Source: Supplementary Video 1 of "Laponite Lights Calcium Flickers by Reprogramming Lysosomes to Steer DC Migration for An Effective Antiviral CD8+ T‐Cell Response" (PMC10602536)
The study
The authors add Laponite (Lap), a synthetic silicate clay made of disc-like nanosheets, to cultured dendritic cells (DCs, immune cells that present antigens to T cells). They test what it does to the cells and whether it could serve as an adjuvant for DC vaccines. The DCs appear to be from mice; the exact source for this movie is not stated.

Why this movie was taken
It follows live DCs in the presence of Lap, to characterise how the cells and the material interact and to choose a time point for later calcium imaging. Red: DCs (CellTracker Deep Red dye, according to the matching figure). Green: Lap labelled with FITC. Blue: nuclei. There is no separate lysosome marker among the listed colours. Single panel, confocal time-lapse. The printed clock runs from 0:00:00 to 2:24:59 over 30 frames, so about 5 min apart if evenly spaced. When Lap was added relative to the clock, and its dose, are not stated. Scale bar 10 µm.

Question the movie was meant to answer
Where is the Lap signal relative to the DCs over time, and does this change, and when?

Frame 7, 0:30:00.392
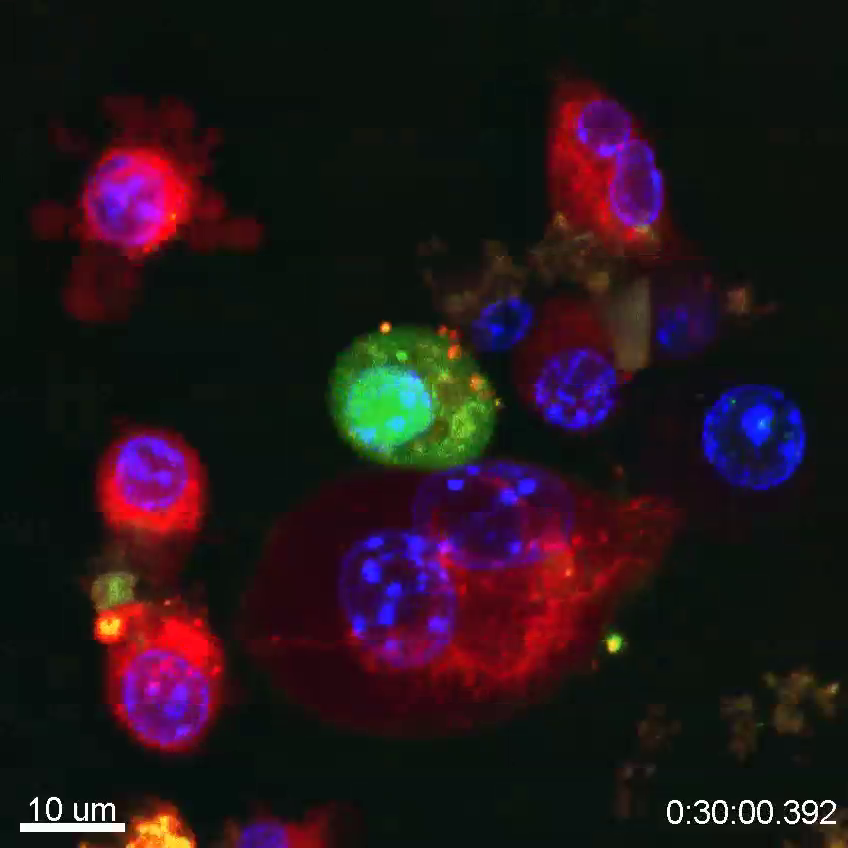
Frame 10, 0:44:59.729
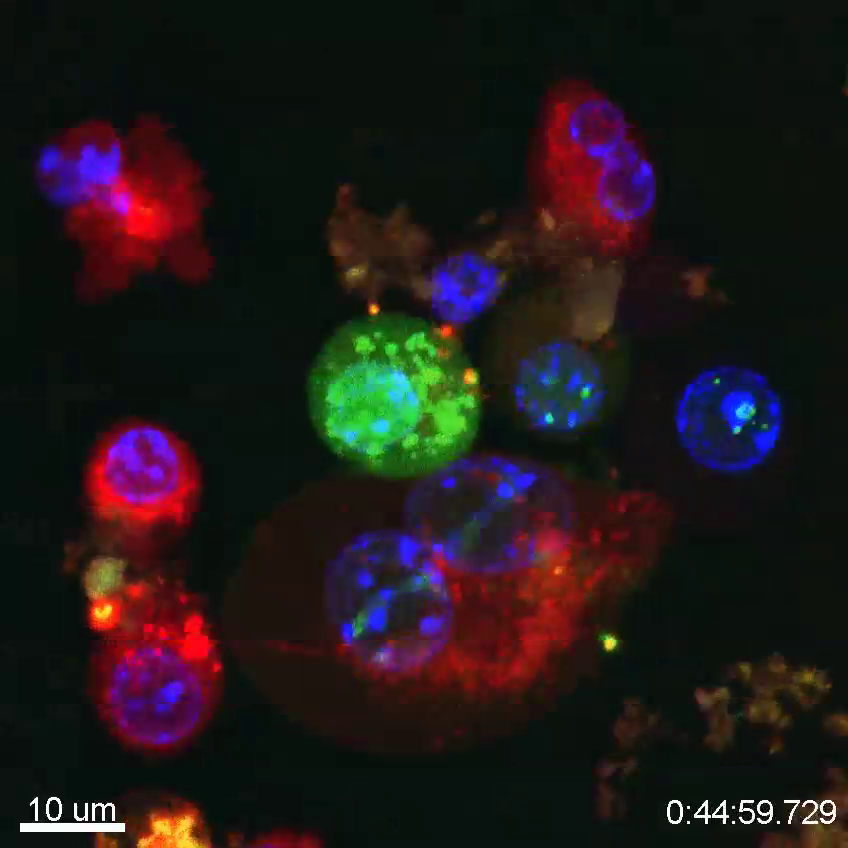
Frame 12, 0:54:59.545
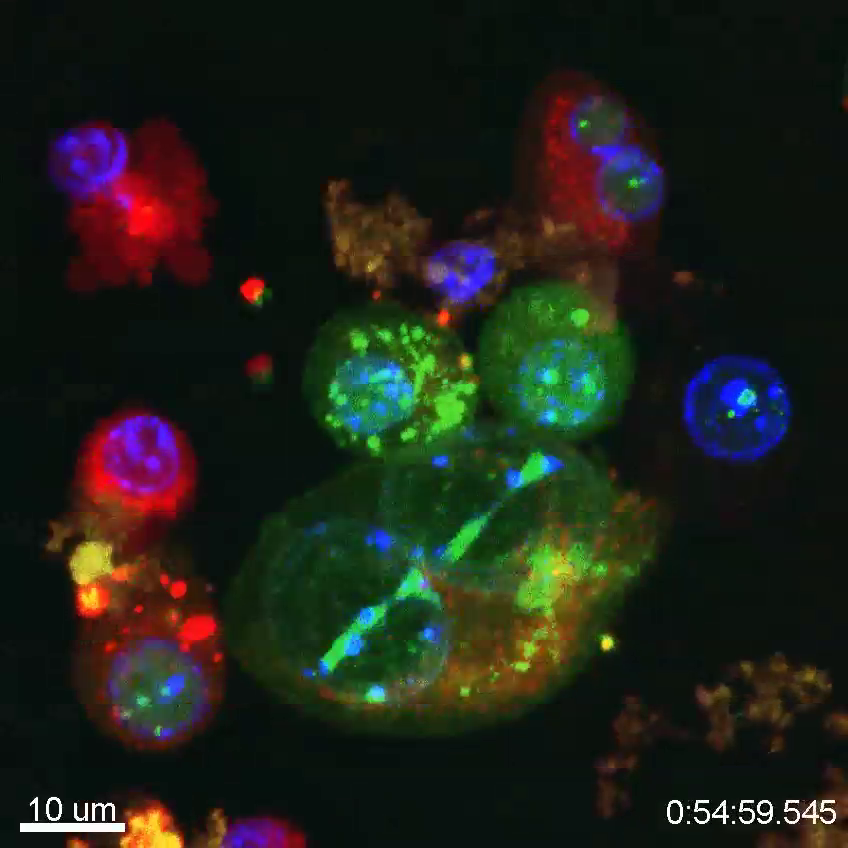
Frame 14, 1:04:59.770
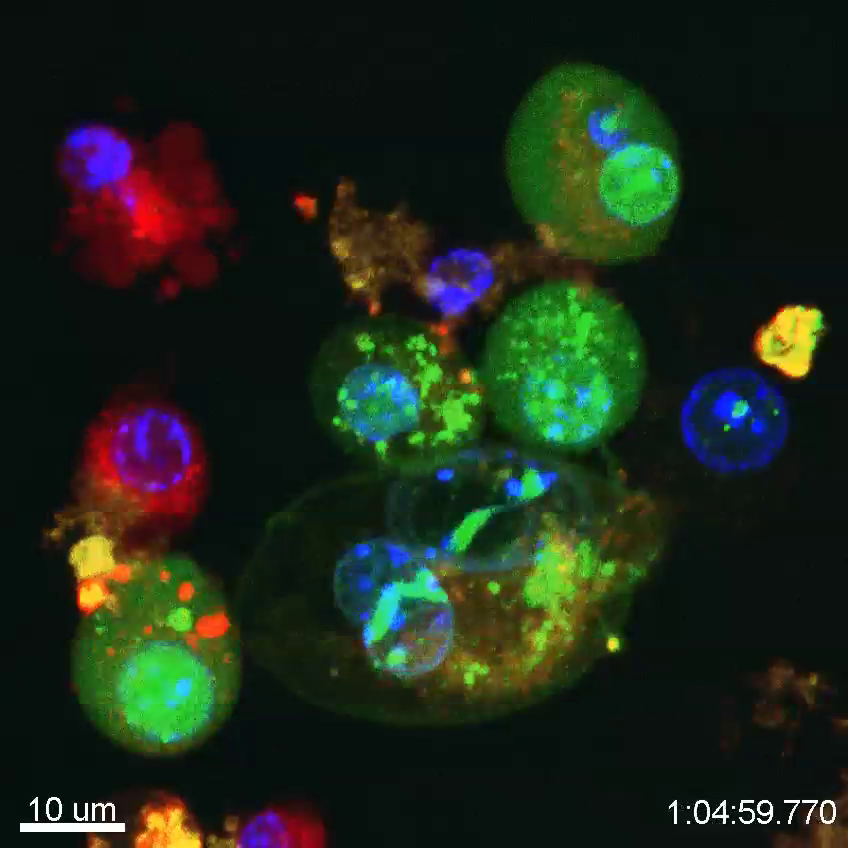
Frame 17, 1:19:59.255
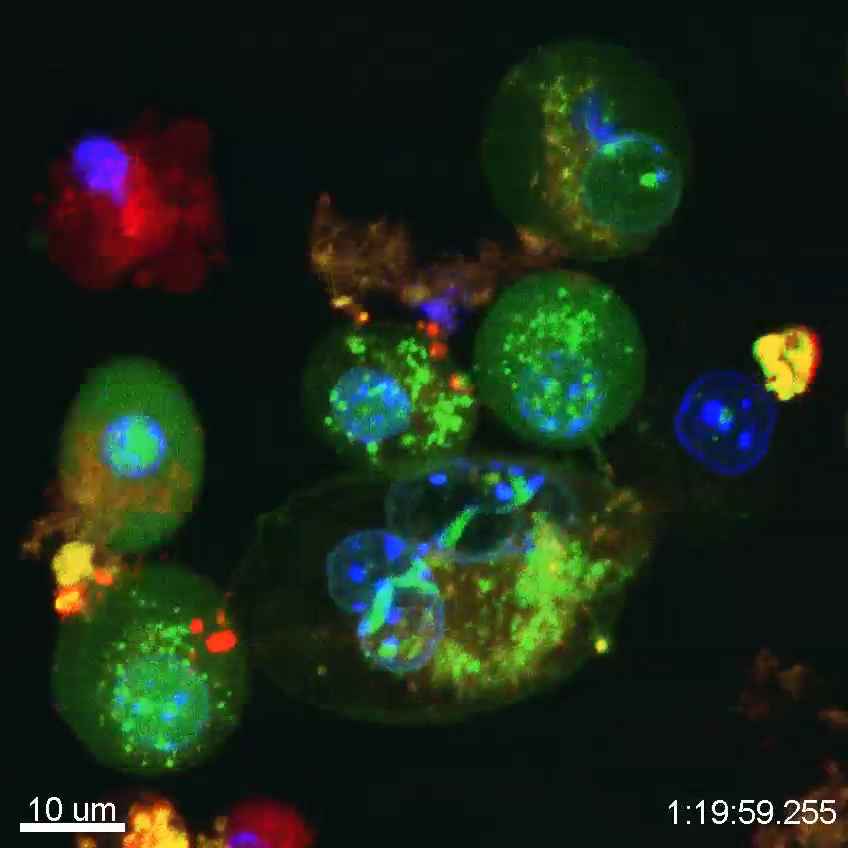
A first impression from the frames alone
First cytoplasmic FITC focus forms where the DC touches the pale block, and grows as the block fades. Frames: at 0:45 this DC has nuclear FITC foci and only faint cytoplasmic FITC. At 0:50 a single cytoplasmic focus appears beside the lower end of the block. It enlarges at 0:55 and becomes an elongated streak by 1:00-1:05. Over the same frames the block dims and disappears, leaving a CellTracker-channel trace at the cell edge. The notes say only that swollen cells close around the block. Inference: block material may enter, dissolve into or wet the cell locally, which would make this a contact-site breach or injection and not uniform leakage. A pre-existing organelle binding FITC, or the swelling cell lifting the block out of focus, could look the same.

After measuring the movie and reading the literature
Green spot beside the block: injection not shown
A green spot does appear in one immune cell next to a pale block, but green had already entered the whole cell, and one cell without such a block grew a similar spot, so injection by the block is not supported.

The tests that would decide this cannot be run: the movie has no z-stack, membrane dye, organelle marker or fast sampling, and only one cell has a pale block. What follows weakens the injection idea but does not exclude it.

The focus is real. Green spots light up in the nucleus at 0:40-0:45, and at 0:50 a round cytoplasmic focus appears at the block's lower left margin. It grows from 1.1 to 2.3 to about 8.3 um2 by 1:00, partly by merging with neighbours near the display ceiling.

The block does not dim as described. Its mean colour is steady in frames 7-12 while its visible area falls. Covering or displacement by the swelling cell fits; dissolution and loss of focus remain untested.

Order speaks against injection. Nuclear foci and cytoplasmic green precede the focus, and at frame 10 cytoplasmic green is 35 beside the block, 33 and 34 on the far sides and 35 at the top. Against this, frame 11 shows a mild near-side excess (65 versus 57, 58 and 61), and diffusion over 5 min could hide an earlier gradient.

Comparison cells give mixed support. Of four viewed closely, one, at lower left without the pale block, clearly forms a similar focus after nuclear foci. It lies 6.3-6.8 um from the nuclear centre, against 6.4-7.6 um in the block cell, and over 6 um from the nearest bright aggregate. The first leaking cell partly matches. The binucleate cell does not: it makes small puncta. The upper-left cell was not measured. So the focus can form without such a block, but is not a general stage.

The best reading, about 70%, is general label entry followed by collection in a body beside the nucleus, with the block there by chance. Membrane failure is inferred from swelling, dye loss and whole-cell filling; the body's identity is unknown, and no earlier body was detected. Seeding by the block after leakage keeps about 12%, local breach about 10%.

Figure 3a prints this movie and the paper calls it internalisation, mainly to lysosomes; the passages read do not mention block or focus. The nearest known work opened, on pyroptotic macrophages, already describes swelling before rupture and dye entry (PMC6294780); entry of outside dextrans into dying cells is also known (PMC8720079). Two calcium movies carry no Lap channel. What is left as new is a description of one cell, so the score stays low.

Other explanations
A. Local breach or injection at the block, about 10%. For: position at the block margin; the focus grows as block area falls; near-side excess of 14% at frame 11. Against: nuclear foci and flat cytoplasmic green at frames 9-10 come first; one cell without the block makes a similar focus; block and cell were adjacent from about frames 4-7 without a focus (by eye). Colour: block G/R 0.70-0.77 in frames 7-12, focus core 1.5 then 2.9; this does not exclude dissolved FITC label. Diffusion within 5 min could erase a gradient, so its absence is weak evidence.
B. The block seeds a deposit after general leakage, about 12%. For: same coincidence. Against: the lower-left cell needs no such block. Untested.
C. Projection or focal shift, about 4%. The focus area persists among later puncta, but no z data.
D. Compression or display artefact, about 1% for the focus (106 levels above background at frame 11); red imprints at foci are artefact.
Remaining about 3%: other.
Block fate: covering, displacement, dissolution and leaving focus cannot be separated; steady brightness mildly favours covering or displacement.

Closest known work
Nearest opened: PMC6294780, single-cell macrophage pyroptosis; swelling and organelle damage precede rupture and nuclear dye entry. Same: swelling with label entry. Differs: no clay; pyroptosis is not shown here.
PMC8720079 (opened): dextrans enter dying cells by membrane permeabilisation. Same: outside macromolecules enter. Differs: flow cytometry, no focus.
PMC4654871 (opened): carbon dots label apoptotic cells more than live ones. Differs: endpoint imaging, other particles.
PMC8289853 (opened): choice of death dye; background.
PMC10602536 (opened, source): same movie, read as uptake to lysosomes.
Left as new: only the description of one cytoplasmic focus at a block in one cell, with one clear similar focus in a cell without the block. No matching report in searches 18-20, 26-28, 32 and 37, which match titles and abstracts only.

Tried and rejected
Block dimming as evidence of dissolution: mean colour steady while area falls. A looser block mask was replaced because it ran onto debris. Loose focus segmentation merged foci and block; replaced by half-maximum tracking. Gradient from the block: absent at frame 10, mild near-side excess at frame 11, larger at frame 14 when the patch contains foci. Earlier body at the same place: inconclusive. First-cell tracking jumped between positions; areas dropped. Binucleate cell: no single focus, against generality. Upper-left blebbing cell: nuclear-associated green, then a large deposit, by eye only. The large binucleate cell, mid-left cell and right-hand nucleus were not scored for a single focus. Calcium movies: no Lap channel.

